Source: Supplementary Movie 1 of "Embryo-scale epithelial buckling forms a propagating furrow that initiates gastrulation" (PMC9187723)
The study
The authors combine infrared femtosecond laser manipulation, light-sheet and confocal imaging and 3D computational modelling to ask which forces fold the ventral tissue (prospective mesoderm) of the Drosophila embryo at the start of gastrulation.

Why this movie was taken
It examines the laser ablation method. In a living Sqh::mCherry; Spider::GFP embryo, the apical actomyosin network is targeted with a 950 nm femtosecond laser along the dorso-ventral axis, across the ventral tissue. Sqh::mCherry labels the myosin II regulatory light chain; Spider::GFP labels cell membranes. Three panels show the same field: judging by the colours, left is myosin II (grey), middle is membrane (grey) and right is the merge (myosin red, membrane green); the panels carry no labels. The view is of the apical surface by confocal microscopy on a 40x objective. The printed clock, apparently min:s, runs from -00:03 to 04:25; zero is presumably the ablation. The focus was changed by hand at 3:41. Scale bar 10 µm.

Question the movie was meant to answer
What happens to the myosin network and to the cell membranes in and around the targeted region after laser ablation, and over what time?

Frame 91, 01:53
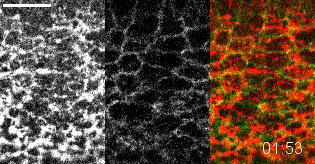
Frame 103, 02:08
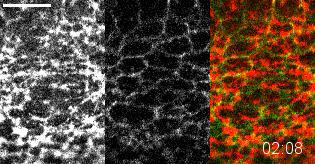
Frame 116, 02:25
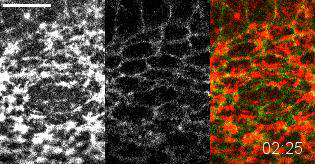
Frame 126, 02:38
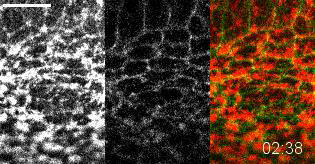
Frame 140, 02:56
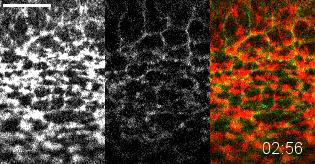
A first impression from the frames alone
Partly rebuilt myosin empties again without a second cut, leaving a smooth-edged pocket, then refills as a mesh. Seen: spots and links filling the central wound by about 01:53-01:58 disappear. By 02:13-02:25 an oval pocket about 11 µm long is nearly empty while its flanks stay bright and hardly move. Threads cross it by 02:45 and a mesh fills it by 02:56. Inference: the rebuilt network may have failed under restored load, like a small spontaneous re-rupture. Alternatively, the first assembly was one pulse that disassembled before ratcheting. Fill, loss and refill take about a minute, broadly like the apical myosin pulses known in these cells. The background does not predict a relapse. Local apical bulging out of the plane remains possible because Spider::GFP also weakens there.

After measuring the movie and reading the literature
Dark pocket reopens briefly in a healing cut
In one fly embryo, about two minutes after a laser cut in its contractile myosin network, a patch about three to four cells wide slowly lost its myosin signal, widened and refilled within about a minute, but with one optical plane nobody can say whether the network gave way or the cells left the focus.

What cannot be done comes first: the movie is one optical plane of one embryo, so the depth test that would decide the matter is impossible here, and the finding is a single event.

The pocket itself is real. In the lower half of the former cut, myosin that had begun to return fades from about 01:50, an oval dark area forms by 02:10-02:25, and a mesh crosses it by about 02:50. The dark area grows from about 27 to 62 µm² and shrinks again while the left flank and the area below keep their brightness. Following the same tissue forward gives myosin 93, 71, 93 and area +41% then back, whichever channel drives the tracking, with a round-trip error below one pixel. A fixed box exaggerates the fall because a bright spot drifts through it; the site was only weakly refilled. The flanks do move.

A snap is unlikely. The edges part at 0.03-0.09 µm/s against about 0.35 µm/s for the real cut measured the same way, and the paper plots mean recoils of 0.8-1.7 µm/s. Slow yielding is still possible, since divergence does accompany the loss. Simple thinning by stretch is not enough either: total excess signal falls 40-100%, depending on the background assumed.

That leaves a true loss of myosin or a shift out of focus. A pulse that fails to ratchet gives the same sequence and timing, but here about three to four neighbours act together and one edge appears to run through an outlined cell. For a shift in depth: membrane and myosin dim together, pocket brightness equals tissue cut below its apex as well as the ablated core, refocusing doubled the signal in this zone, and three other sites in the field dip and recover at almost the same time. Against it: outlines stay readable, sharpness falls only mildly, and some adjacent regions do not dim. I favour a transient out-of-plane shift with some dilation (about 50%); cause and mechanism are untested.

The paper reports recoil, dilation and eventual recovery; Fig. 1a jumps from 1.9 to 3.6 min, past the pocket. Figs. 2 and 5, Supplementary Figs. 2 and 3 and the reviewer exchange do not show it. Movie 2 cannot test repetition. The relapse is unreported in what I read, but its ingredients are known.

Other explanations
1) Unratcheted myosin pulses in several cells: about 28%. For: real loss followed by re-expansion and refill is the known sequence; the roughly one-minute cycle fits 60-90 s fluctuations; myosin declined (107 to 91) while area was flat. Against: about three to four adjacent cells in step, and 1 edge that appears to cross a cell. Cell-by-cell myosin traces could not be obtained reliably, so this is not excluded.
2) Mechanical yielding of the restored network: about 12%. For: local divergence (+41%) coincides with the loss, as the first reader's test asks; oval smooth outline. Against: no abrupt onset; edges part 4-10 times more slowly than at the real cut and far below the paper's 0.8-1.7 µm/s mean recoils (Fig. 5e, n = 6 embryos); the site was already weak. Slow ductile yielding is not excluded.
3) Pure dilution by stretching, no loss: about 8%; total excess is not conserved.
4) Bleaching, saturation, repeated frames: rejected; about 2% for anything else.

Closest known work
Nearest: PMC4445457 (opened by passages): unratcheted pulses in unablated ventral furrow cells, constriction followed by re-expansion. Same tissue and sequence. Left as new, if the loss is real: several adjacent cells in step, inside a healing cut (one event).
PMC7403717 (opened by passages): medial actomyosin disassembly accompanied by surface relaxation; βH-spectrin loss gives non-ratcheted and expanding cells. Genetic, not wound recovery.
PMC10602173 (opened by passages): 60-90 s myosin fluctuations; modelling.
PMC4846315 (opened by passages): same 950 nm ventral cut, recoil about 4 s; no recovery relapse in passages found.
PMC9618044 (opened by passages): contractile instability and gaps in yeast ring ghosts.
PMC8896829 and PMC5440693: not opened, abstracts only.

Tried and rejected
Sudden divergence: none; opening is slow against the real cut as positive control. Per-cell watershed: labels merge and split; only the centre cell (about 17 to 21 µm², frames 88-108) and the left outline (about 41 µm², frames 88-112) were stable, and the left later shrinks or splits. GFP sharpness as focus gauge: indecisive. Movie 2 relapse search: candidates coincide with laser spots and refocusing. Scale error in a check corrected with a check. Missing tracking check now run: forward-backward error 0.2-0.3 px and three channel choices agree. Pure dilution, part of my first explanation, was lowered because total excess is not conserved. Uniqueness failed: 3 other dip sites.

